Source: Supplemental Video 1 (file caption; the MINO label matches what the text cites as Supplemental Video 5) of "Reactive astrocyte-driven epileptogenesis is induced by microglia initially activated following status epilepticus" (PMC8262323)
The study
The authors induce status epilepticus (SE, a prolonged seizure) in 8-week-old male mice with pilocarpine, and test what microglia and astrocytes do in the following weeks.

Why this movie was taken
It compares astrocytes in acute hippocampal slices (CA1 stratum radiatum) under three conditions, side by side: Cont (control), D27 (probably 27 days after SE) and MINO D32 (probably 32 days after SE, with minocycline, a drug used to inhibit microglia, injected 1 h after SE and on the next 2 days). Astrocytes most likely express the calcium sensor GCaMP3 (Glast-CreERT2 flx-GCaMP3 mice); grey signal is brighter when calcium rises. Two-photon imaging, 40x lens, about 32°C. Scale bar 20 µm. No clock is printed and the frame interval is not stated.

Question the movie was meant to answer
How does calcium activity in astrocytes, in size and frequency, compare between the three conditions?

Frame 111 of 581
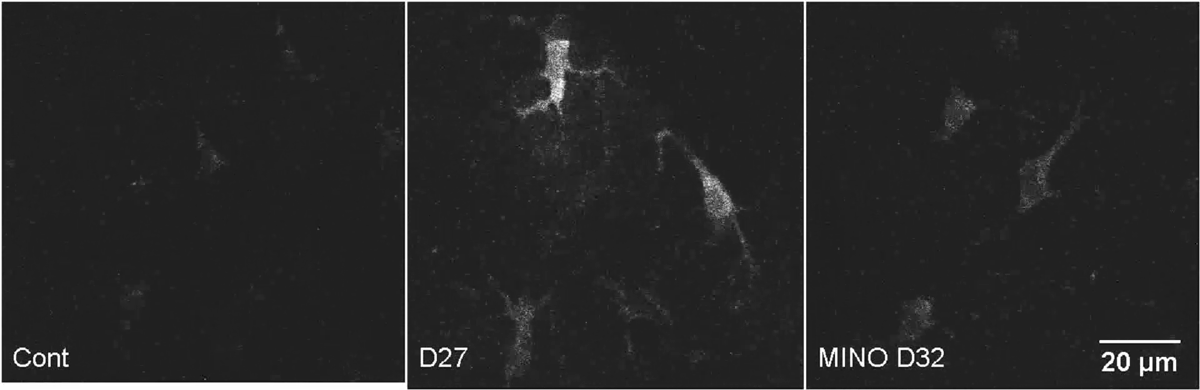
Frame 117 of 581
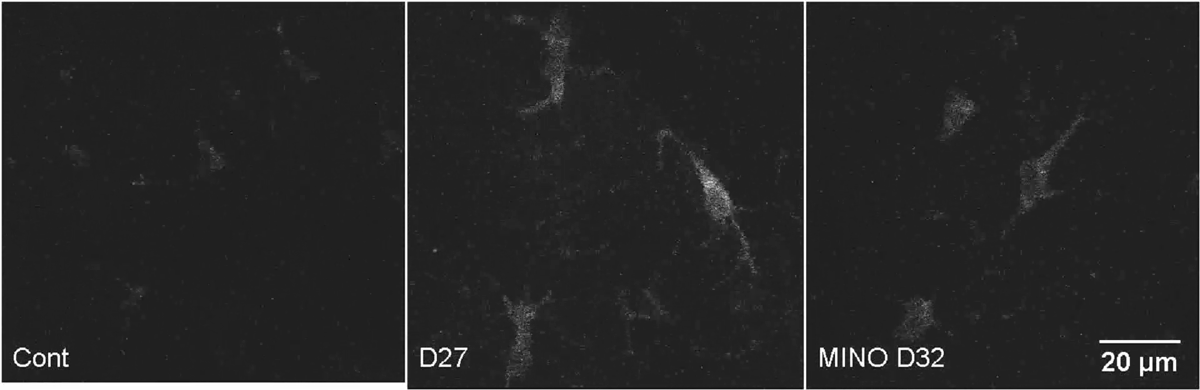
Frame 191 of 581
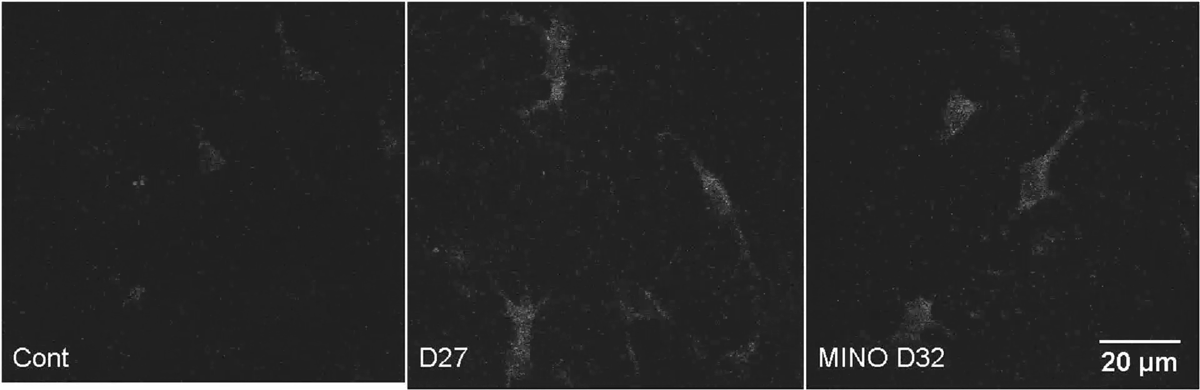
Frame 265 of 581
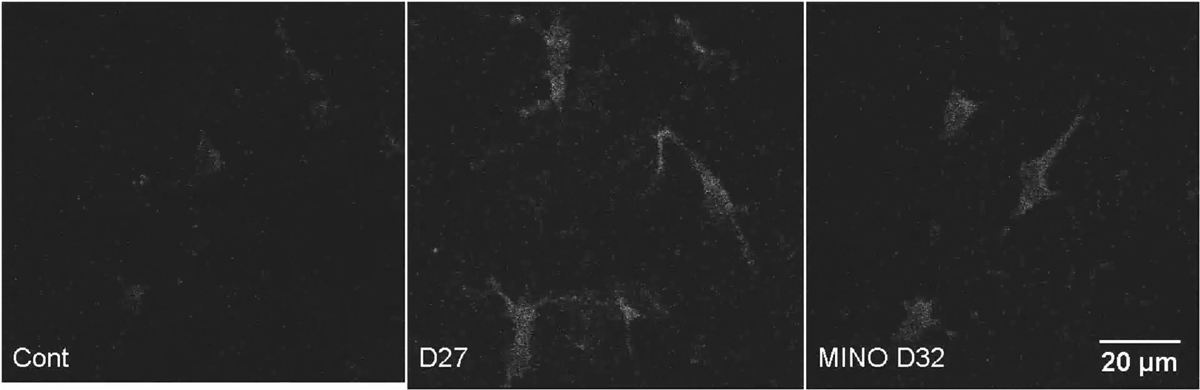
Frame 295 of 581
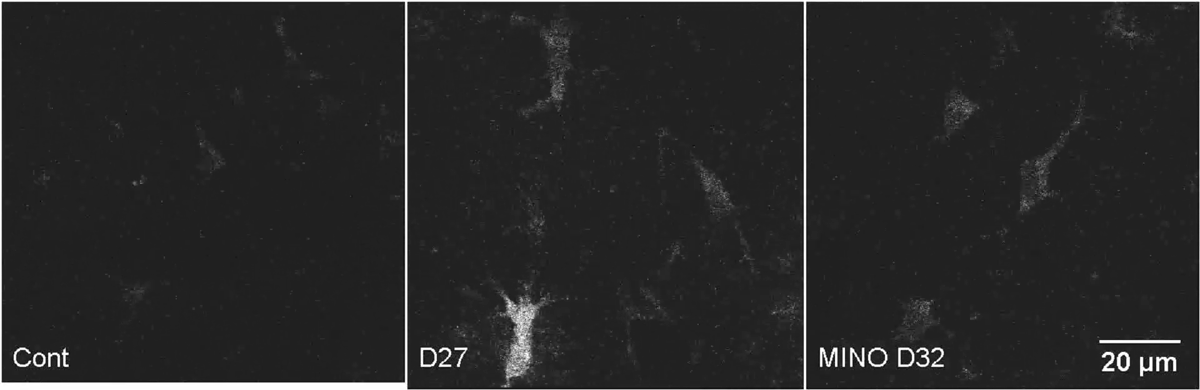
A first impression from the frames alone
All three hook-led transients of the elongated cell coincide with flares in the smaller astrocyte; two smaller-cell flares soon after a transient do not engage the hook. Seen: the smaller cell's branch point is bright in the sampled frames around each hook-led event (100, 265-266, 431-448). Around 445-448 faint arbor lies between its ascending process and the hook's downturned limb, and at 565 that limb reaches further toward the same area. The smaller cell also flares at 133 and 315 without a hook response, both within about 15-30 frames after an elongated-cell transient ended. Inference: the pair may be coupled, directly or by shared input, with a refractory hook. This would explain the 'favoured initiation site' as a contact with an active neighbour, not an intrinsic hot spot. The order is not consistent: the smaller cell leads near 431-440, but the hook (from 258) may lead near 265.

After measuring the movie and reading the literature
Paired astrocyte flashes not shown beyond chance
Two neighbouring brain support cells did brighten near the same time on three of three named occasions, but with only five events this is not clearly more than chance, so the movie does not show that one triggers the other.

After a prolonged seizure, astrocytes in this slice show large, slow calcium rises. One elongated cell often starts its rise in a hooked process. The first reader noted that a smaller neighbour brightens around the same times and proposed that the neighbour drives the hook.

First, the limits: this is one pair of cells with five hook events, and no blocker or dye filling was applied, so cause cannot be tested.

The flashes are real. Drift is at most 0.4 px and no frames repeat. The neighbour's branch point is active within ±10 frames of three of the three named hook onsets, and four of all five. The still frames missed a soma-first event at 34, a process-only event at 565 and a limb-only event at 83-92. Two of the three named flares are a 20-24 µm2 spot.

The smaller cell is active for a third of the movie. Sliding the traces gives p=0.077 for three of three, 0.10 for four of five, and weaker values at ±5 and ±15 frames. A simulation shows this test would find strict one-to-one driving in 95% of cases, but coupling of half the events in only 23%. Strict driving is therefore disfavoured; occasional coupling is not excluded.

Some measurements lean the other way. The neighbour's rod-shaped part matches the hook at r=0.39, p<0.001. Its tiles as a group reach p=0.054, and the space between the cells is faintly brighter over four hook events, p=0.022. The correlations come from one episode: without frames 421-475 they fall to about zero. The gap brightening is strongest at 441-461, with a weaker hint at 565. No front crosses the 19 µm gap in the kymograph, and the order of the cells changes between events.

A refractory hook is not established. Limb events can follow one another after 7 and 28 frames, and the neighbour's flare at 535, 74 frames after the last hook event, drew no response for 30 frames.

Across D27, regions in the same slice are no more correlated than regions in different slices; five other movies show no convincing excess, though one leans that way on few pairs.

The paper measures only somatic size and frequency. The nearest work, in rats after pilocarpine seizures, reports reduced coupling and spread (PMC6028739). Process-to-soma spread and seizure-linked synchrony are described elsewhere (PMC11089000; PMC4471369).

Conclusion: coincident flashes are seen; a link between the cells is not shown. One episode remains open.

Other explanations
(1) Occasional coupling of the pair (gap junction or ATP), about 10%. For: episode 429-461, with ascending process at 429, hook 441, rod peak 446; gap box 1.35 grey, p=0.012; limb extension near 565 with an ascending-tip event at 559-564. Against: no travelling front; gap signal also at 305-327 with no hook response (1.05 vs 0.70 in a control box); no correlation outside the one episode.
(2) Shared input or local co-activation in the 441-450 episode, about 12%. For: the large lower-left astrocyte also starts at 442. Against: that cell matches 1 of 5 hook onsets at ±10 frames, p=0.76; no field-wide excess. The control slice's cell also flashes near 451 (frames supplied), so overlap across slices occurs without any link.
(3) Refractory hook explaining the misses, about 3%. Against: limb events can follow each other after 28 frames (55 to 83) and 7 frames (92 to 99), while the misses begin 16 and 27 frames after the last hook event; the 535 flare came 74 frames after and drew no immediate response. Too few events to test formally.
(4) Drift, duplicated frames or saturation: excluded.

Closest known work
Nearest: PMC6028739 (opened). Rat CA1 stratum radiatum 2-4 weeks after pilocarpine SE: fewer dye-coupled astrocytes (6.6 vs 15.3) and reduced spread of calcium events. Same region and model type; rat, dye coupling, no single-pair timing. 
PMC4471369 (opened): astrocyte synchrony during low-Mg2+ seizure-like events, gap-junction sensitive; juvenile rat, acute model.
PMC11089000 (opened): hippocampal astrocyte signals travel from processes to soma, and depend on recent activity; awake mice, single cells.
PMC7957061 (opened): simulation of fluctuations in thin processes. PMC10572460 (opened): PTZ kindling, no pair-synchrony passage found. PMC5640625 (abstract only): waves in culture by gap junction and ATP.
Left as new: nothing established; at most one unrepeated multi-cell episode.

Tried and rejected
Upper-right process (topTR) vs hook: r=0.40, p<0.001; 0.57 with 421-475 cut. Chosen after the fact, about two coincident events; it shows a nominally significant match can arise from few events, though a real link there is not excluded. 
Comparing the best smaller-cell tile (0.57) with the best MINO tile (0.58) was unfair because MINO has 414 tiles against 82; replaced by shift nulls per region: smaller cell p=0.06, MINO p=0.40. 
Same- vs cross-recording pairs with p<0.05: main 7.0 vs 8.0%, s257 9.0 vs 11.0, s254 8.7 vs 3.8 (80 and 52 pairs), s255 11.7 vs 10.6, s258 9.4 vs 9.9, s259 12.8 vs 10.2. In s257 and s258 the two panels are the same slice before and after drug; they are separate recordings. The region finder in a check was not itself checked on an implanted coupled pair. 
First drift estimate included the printed label; redone. No seconds are given, the frame interval is not stated.

